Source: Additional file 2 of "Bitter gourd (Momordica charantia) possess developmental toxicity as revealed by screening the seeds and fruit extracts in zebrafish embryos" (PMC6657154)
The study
The authors expose zebrafish (Danio rerio) embryos to methanol extracts of bitter gourd (Momordica charantia) fruit or seeds, from the eight-cell stage onward, over a range of concentrations. They examine survival, overall development, the heart and blood circulation, comparing with untreated or methanol-treated embryos.

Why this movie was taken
It accompanies the seed-extract dose series. The file is labelled "BG seeds heart" (BG = bitter gourd), and the text cites it for embryos treated with 10 µg/ml crude seed extract. It shows one live wild-type embryo by transmitted light, with no fluorescent marker, in a single panel with a black border. The matching still images are of embryos at 3 days post fertilization, anterior to the left; the movie's exact age is not stated separately. No clock or scale bar is shown; frame interval and playback speed are not given, and many frames are duplicates.

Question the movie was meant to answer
What do the heart, its beating and the blood circulation look like in an embryo raised in this dose of seed extract?

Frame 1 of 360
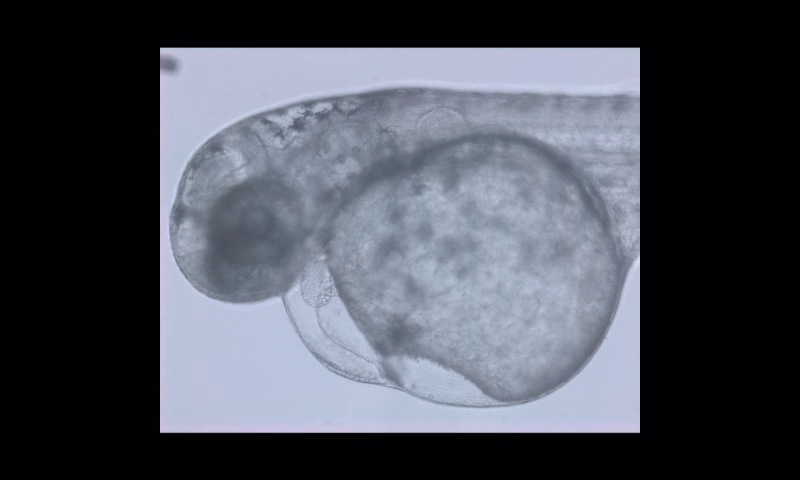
The subject is a live zebrafish embryo whose heart should be pumping blood in series: venous blood crosses the yolk in the common cardinal veins, enters the thin-walled atrium, passes to the muscular ventricle and leaves through the outflow tract to the gill arches and aorta. Normally, by about 3 days, the heart tube has looped so that the two chambers lie side by side in a snug pericardial sac. At this age oxygen still reaches tissues largely by diffusion, so an embryo can survive for several days without circulation (PMC7554775), which makes the defect easy to observe. The experiment asks whether seed extract, present since the eight-cell stage, disturbs heart form, beating or flow.

This embryo already looks abnormal. Fluid distends the pericardium below the eye, and within it the heart appears as a compact, granular-walled chamber, probably ventricle, joined end to end with a long, thin-walled sac, probably atrium. That sac is almost as wide as the ventricle at its upper end and tapers to a tether at the ventral yolk, which suggests poor looping and stretching rather than collapse. A second clear pocket separates yolk from ventral skin, consistent with yolk-sac oedema, and the yolk remains bulky. The eye and skin melanophores are pigmented, so development has progressed well beyond the first day. A single frame cannot show whether the heart beats or blood flows.

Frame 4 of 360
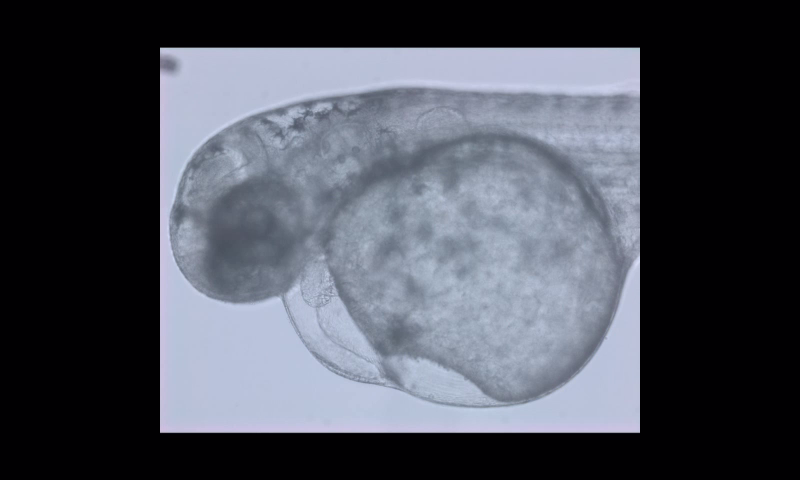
The heart does not visibly change over these four frames: the ventricle-like chamber keeps the same outline, the drawn-out tube below it keeps the same width and course, and no blood cells shift in the tube or over the yolk. This is not evidence of cardiac arrest. Many frames in this file are duplicates and the frame interval is unknown, so the stretch may span only a small part of one cycle, or no new moment at all. Zebrafish hearts at about 3 days typically beat two to three times per second, and even a healthy one could look still over so short a sample.

The stillness therefore leaves beating and flow open, while the swollen pericardium and stretched heart remain as described. A later change in chamber width or wall position would show contraction; moving cells would be needed to show that it drives circulation.

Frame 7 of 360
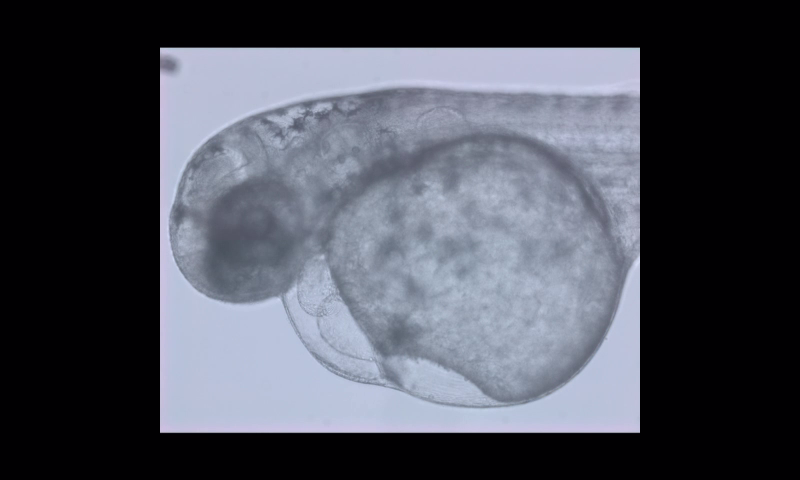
The heart is beating: the upper chamber, probably the ventricle, has gone from a contracted to a relaxed state. It holds its compact outline through frame 6, then by frame 7 is longer and wider, with a clearer interior and a more finely drawn wall, as expected when heart muscle relaxes and the wall stretches around a larger lumen. The earlier stillness therefore came from repeated frames, not arrest, and the single step cannot give a beat rate or relaxation speed.

The expanding chamber now overlaps the top of the drawn-out tube, where a curved edge probably marks the atrioventricular junction. The tube's outer wall also bows slightly away from the yolk, so the presumed atrium has been displaced or is filling; it has not plainly squeezed shut. The pericardial sac keeps its swollen outline. No blood cells can be followed across the junction, so contractile function is established but effective pumping is not.

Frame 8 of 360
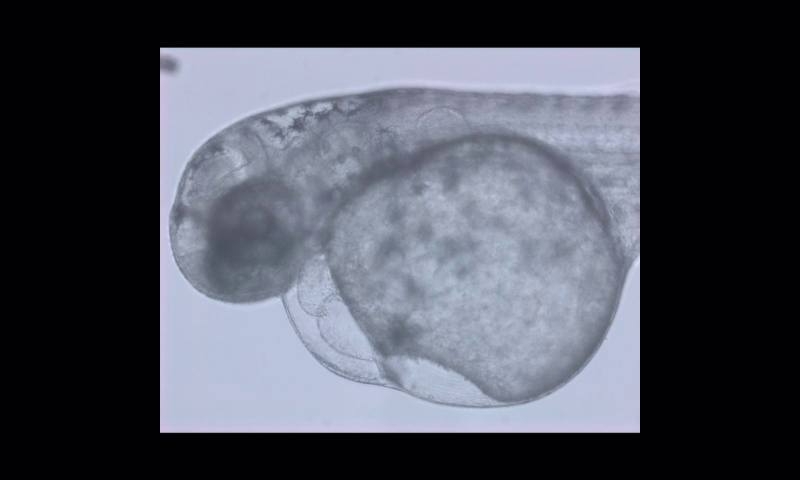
The heart stays in the relaxed state it reached in the previous frame: the presumed ventricle keeps its wide, clear lumen, the curved edge at the probable atrioventricular junction has not moved, and the drawn-out atrial tube keeps the same bow away from the yolk. No cells shift within the heart, over the yolk or along the trunk above it, where the main axial vessels should run.

This is most likely a repeat of the same instant, so it shows neither a pause in diastole nor stalled blood. It gives no measure of how long the ventricle stays filled. The next useful sign would be the ventricle narrowing again, and whether the atrial tube changes width before it, as expected if excitation still passes from atrium to ventricle.

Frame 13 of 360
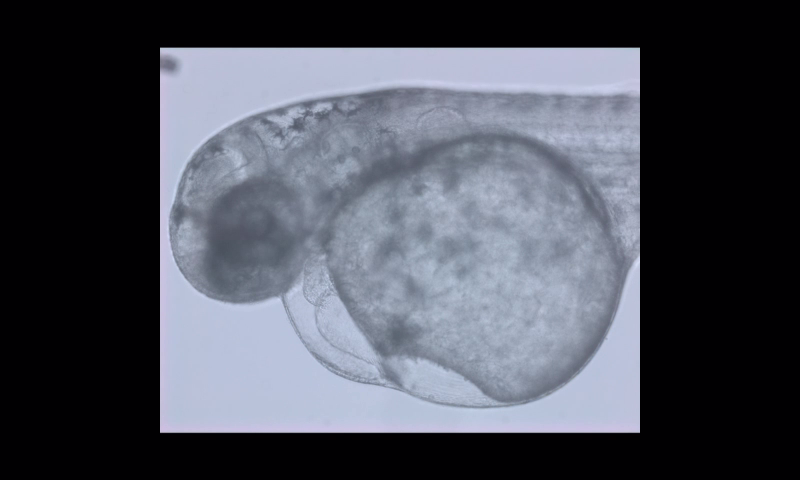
The ventricle has contracted again. Its muscular wall has drawn in from the front and from below, so the chamber is shorter and narrower than in the relaxed state, and the smaller lumen is crowded by granular wall. With the earlier relaxation, this shows the heart muscle can both shorten and release, although duplicate frames still prevent a rate estimate.

As the ventricle shortens, it no longer overlaps the presumed atrium, and the constriction between them, probably the atrioventricular junction, is pulled up toward the head. The atrium's upper end follows and looks fuller, while its lower wall flattens slightly toward the yolk. This fits passive stretching of a tethered tube, perhaps with some filling or backflow from the ventricle; no coordinated atrial squeeze is evident between these two moments.

The atrial lumen stays clear, with no blood cells to follow, and the pericardium remains swollen. The ventricle therefore beats, but forward flow is still unproven.

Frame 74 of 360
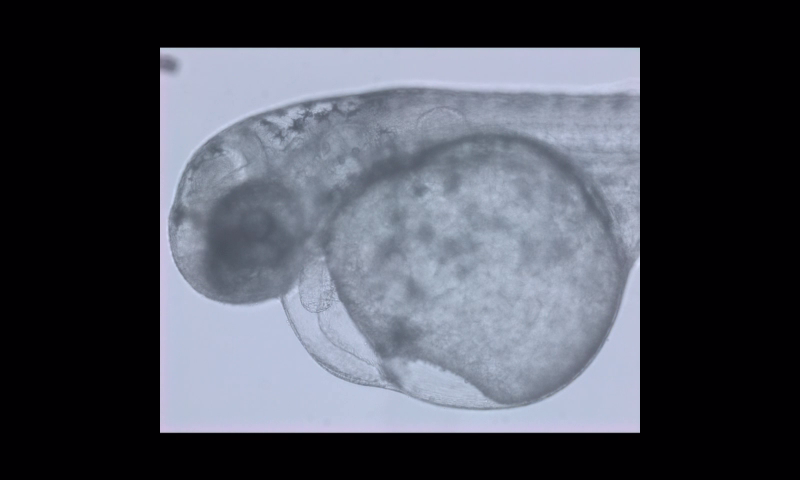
The heart is still beating: across this stretch the ventricle keeps switching between a longer, smoother state and a shorter, crowded one, and its most compact shape appears near frame 49. Its muscle therefore still excites, contracts and releases. Because each captured image is held for about six frames, only some ten separate moments are shown, so neither the rate nor the number of beats is known.

The current frame catches the ventricle partly contracted, with coarse wall bunched beside the atrioventricular junction. The atrium's outer wall lies closer to the yolk than in the moment before, when the ventricle was longer and the atrium at its widest. The atrium is therefore not simply full whenever the ventricle is small. It could be refilling after a squeeze of its own, or could be tugged by the shortening ventricle; these moments do not separate the two.

The stretched heart, swollen pericardium and fluid pocket under the yolk persist. No blood cells can be followed through the clear atrium or across the yolk, where venous return should run. Persistent beating with no visible circulation fits weak or ineffective pumping, scarce blood cells, or both.

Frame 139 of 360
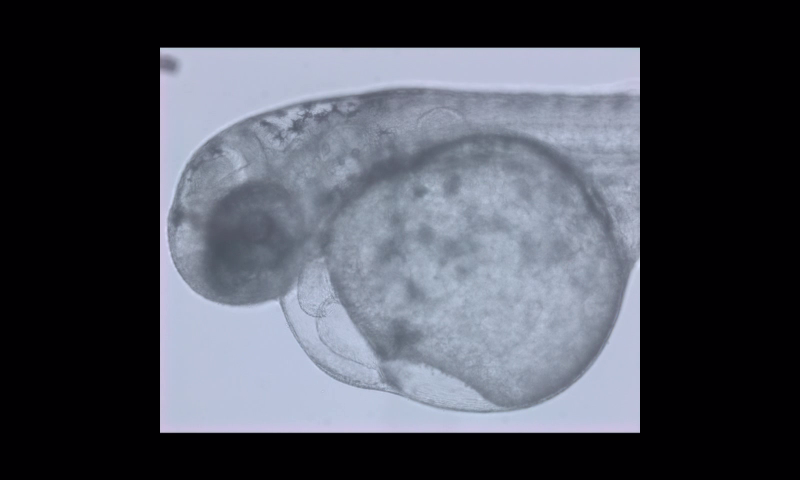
The atrium is contracting as a chamber in its own right. At several moments in this stretch, most strongly near frames 85 and 97, its outer wall draws in along its length until it is about a third narrower than when full, and its wall turns coarse and beaded. At just these moments the ventricle is longest, broadest and clearest. At others the atrium is wide and smooth while the ventricle is smaller, as in the current frame, where the ventricle is intermediate in size. Wall thickening as the lumen narrows favours active atrial contraction over passive tugging. A squeezed atrium beside a full ventricle is what a heart shows at the end of filling, so excitation probably still passes from atrium to ventricle. The images are too sparse to follow one beat from start to finish, so this order is inferred from the pairing of chamber states.

Fluid therefore probably shifts between the chambers, although refilling from the veins cannot be told from backflow through the atrioventricular junction. No blood cells can be followed in either lumen or over the yolk, so circulation remains unproven. The stretched heart, swollen pericardium and ventral yolk oedema persist without visible worsening, which places the defect more in form and effective output than in loss of contraction.

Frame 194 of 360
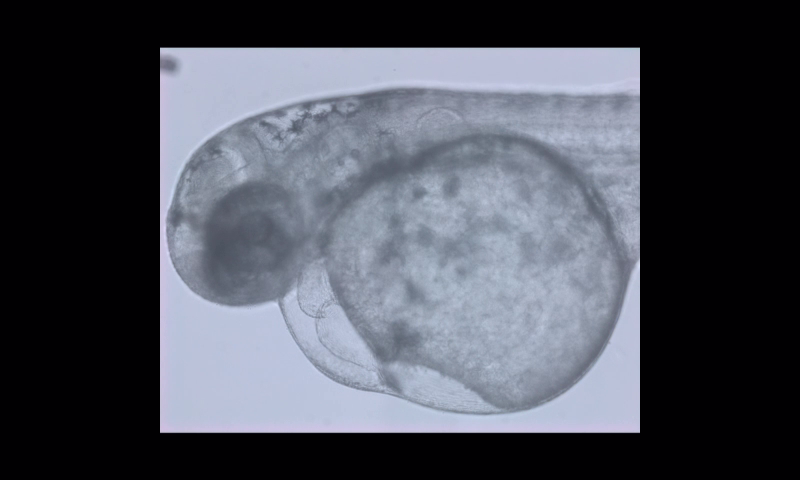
The heart keeps its two-chamber alternation, and its contractile range has not shrunk: the ventricle still reaches both the very compact state (near frame 145) and the fully expanded one. In the latest moments, the ventricle is small and granular beside a partly filled atrium. It then appears ballooned into a thin-walled, clear chamber while the atrium is narrow along most of its length and its wall is coarse. In the current frame the ventricle is intermediate in size and the atrium wide and smooth. Neighbouring images may come from different beats, so this last change could be emptying or the early filling of a later beat. Both chambers clearly change volume substantially, and the squeezed atrium again coincides with the fullest ventricle, which strengthens the case for active atrial contraction coupled to the ventricle.

Stroke size alone therefore probably does not explain the missing circulation. Even the fully expanded ventricle contains no recognisable blood cells, so the heart is probably moving cell-poor fluid. Red cells might be scarce or held elsewhere, and some fluid might slip back through the atrioventricular junction; neither is visible. The atrium remains stretched toward the ventral yolk, and pericardial and yolk oedema persist.

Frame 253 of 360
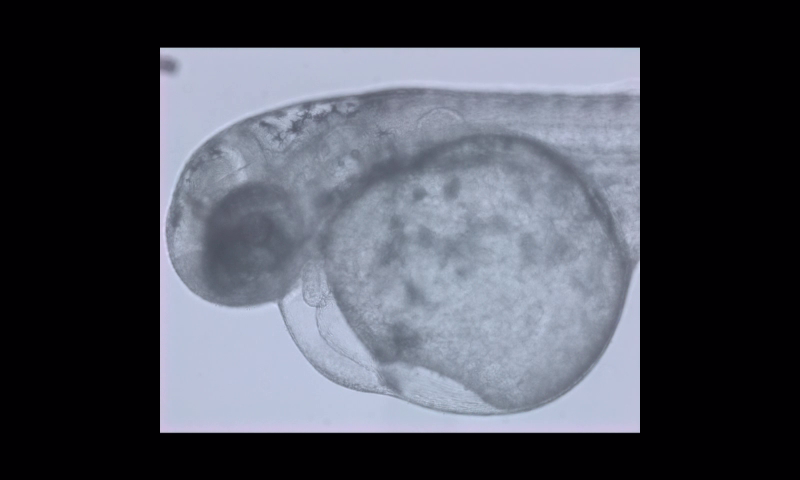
The heart is still contracting strongly: the ventricle, broad and clear in the preceding moment, is now short, narrow and packed with coarse, granular wall, close to its most compact shape. Earlier in this stretch, near frame 199, the atrium was squeezed beside a full ventricle, so both chambers are still working. The preceding and current images need not belong to one beat, so how fast or how evenly the ventricle shortens cannot be judged.

The atrium bears on where the fluid goes. With the ventricle contracted, it is narrower than when the ventricle is relaxed, yet wider than at its own squeeze, and its upper end is drawn headward with the junction. That is what partial refilling during ventricular contraction would give, but the fluid could come from the veins or leak back through the junction, and a sideways pull would also change its outline. There is no gross ballooning of the atrium to suggest that most of the ventricle's fluid returns to it. Some probably leaves through the outflow tract, hidden near the eye, though one side view cannot measure volume.

No blood cells can be followed in the heart or across the yolk. Pericardial and yolk oedema and the stretched heart persist, so contraction continues without visible circulation of cells.

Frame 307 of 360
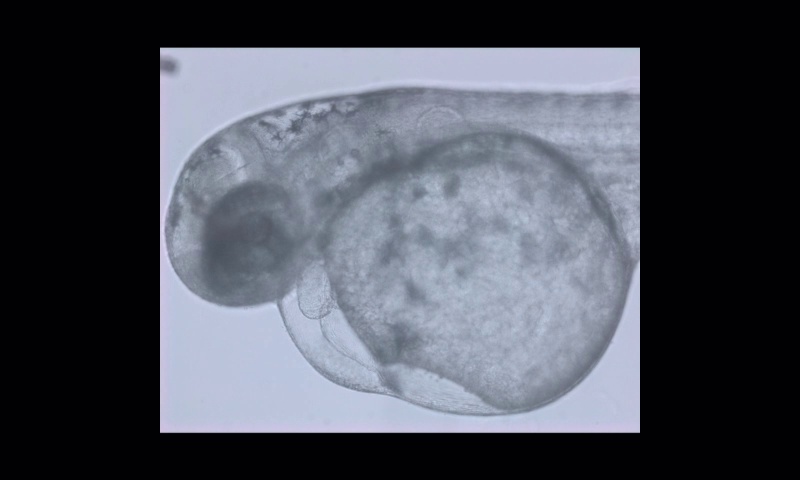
Both chambers are still contracting in the same stretched heart. The atrium is clearly drawn in near frame 271, when the ventricle is broad, and again near frame 295, when the ventricle is smaller and granular. Between these moments it is wide and smooth beside an intermediate to full ventricle. In the current frame the ventricle is still large, but its wall is bunched and coarse beside the probable atrioventricular junction, and the atrium is about a quarter narrower than in the moment before. This is best read as the turn from atrial to ventricular contraction, so the ventricle is larger than at frame 253 because it is earlier in its contraction, not because it has dilated. It is not caught in its most compact state after the first images of this stretch, which may only reflect when the images fell.

No blood cells can be followed, and the pericardium is still swollen. The yolk has settled slowly toward the ventral skin since the start, leaving the pocket below it slightly shallower, probably through a shift of the body rather than resorption of fluid. In other zebrafish studies, several cardiotoxic chemicals give pericardial oedema with an elongated, unlooped heart (PMC4164227); this recording cannot show whether swelling or heart malformation came first.

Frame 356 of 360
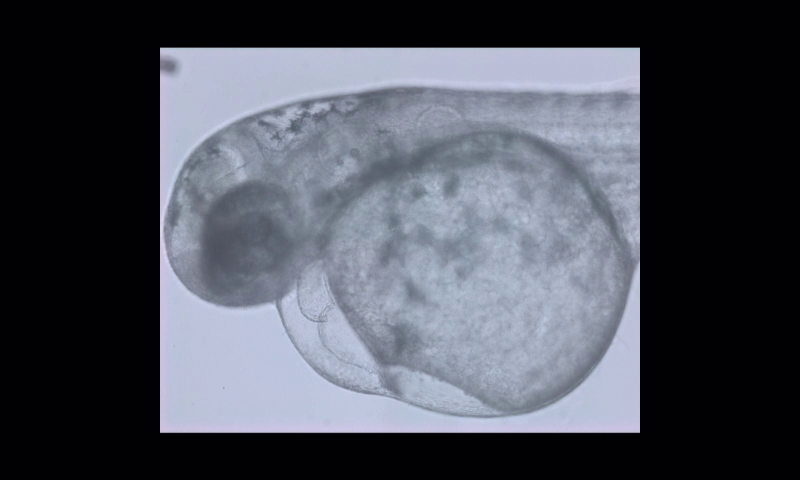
The heart is still coupling its chambers as the recording ends. Near frames 319 and 343 the atrium is narrowed toward the yolk along its length and its wall is beaded, while the ventricle is as broad, thin-walled and clear as at any time in the movie. In the images between and after these, the atrium is a wide, smooth-walled sac and the ventricle intermediate in size, as now. Crumpling of the atrial wall just when the ventricle is fullest suggests that atrial muscle shortens first and excitation then passes to the ventricle. The most compact ventricle is not captured in this last stretch, so filling and atrial contraction are shown to persist better than the full strength of ventricular contraction. The short double line between the chambers is probably the folded wall of the atrioventricular junction; whether it seals against backflow cannot be judged.

Neither lumen contains recognisable blood cells, and none can be followed over the yolk. Overall, this embryo keeps a repeated, two-chamber beat in a stretched, poorly looped heart, with persistent pericardial and yolk oedema and no visible circulation of cells. The yolk has slowly settled toward the ventral skin, so the pocket beneath it ends slightly shallower, with no sign of swelling getting worse. One treated embryo cannot by itself attribute this to the extract.

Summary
The zebrafish heart moves fluid by alternating its two chambers: the atrium should fill the ventricle, which ejects toward the gill arches. In this embryo both chambers still contract, but they lie end to end, drawn out toward the ventral yolk and apparently poorly looped, inside a fluid-swollen pericardium. The ventricle is small and granular at frame 1, wider and clearer at frames 7–8 and contracted again at frame 13. It is most compact near frames 49, 145, 211 and 253, and only partly contracted at frame 74. The atrium is squeezed, about a third narrower than when full, near frames 85, 97, 187, 199, 319 and 343, and each time the ventricle is close to its fullest. It is also drawn in near frames 271 and 307. This pairing suggests that atrial muscle contracts first. Both chambers are still changing shape at the end, although the most compact ventricle is not captured after about frame 258. No blood cells could be followed. The movie holds only about 60 separate images, each repeated for about six frames, so real times, beat rate and the course of any single beat are unavailable.

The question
The movie answers partly. Heart form is clear: frames 1, 8, 253 and 356 show a stretched, apparently poorly looped heart, pericardial oedema and fluid beneath the yolk. Beating is also clear: compare frames 1 and 8 for the ventricle, and frames 97, 199 and 343 with 139 and 356 for the two chambers. Circulation appears absent or very sparse. In the study's control and fruit-extract recordings, moving blood cells show up readily in trunk, brain and heart; here the same kind of image-to-image change is found in the heart but traces no vessel in the trunk or across the yolk. The trunk is less sharply focused here, plasma is invisible, the outflow tract is hidden and the tail is outside the view, so slow or cell-free flow is not excluded. Heart rate and valve function remain unanswered. The control lacks these defects, but one embryo of each kind cannot prove that the extract caused them.

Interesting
The ventricle changes volume substantially yet contains no recognisable cells (frames 8, 187, 343), whereas in the fruit-extract embryo the ventricle is visibly packed with them. Blood formation may be reduced, or cells may be trapped or destroyed. Another plant-derived compound, beta-lapachone, gives linearly arranged chambers, pericardial oedema and few or no circulating red cells through red-cell and endocardial death (PMC3197495), so one cause for heart form and missing cells is possible. I am moderately confident that the lumen is cell-poor, but not of the cause. Haemoglobin staining, a gata1 reporter and cell-death staining along the whole body would separate these.

Atrioventricular order appears to survive severe stretching (frames 97, 187, 343), so conduction may be spared while looping or valve formation fails. Confidence is moderate. High-speed calcium imaging, with tracer particles to detect backflow, would test it.

The head remains tucked against a bulky, round yolk, with no protruding jaw and only light pigment, whereas the control has a straightened head, a jaw, dark pigment and a smaller yolk. If the two are the same age, this suggests general delay, and the heart defect may be partly secondary. Confidence is moderate, because neither movie's age is stated. Head–trunk angle and stage markers could be compared with siblings, and exposure could be started after cardiac looping to separate delay from direct cardiac toxicity.

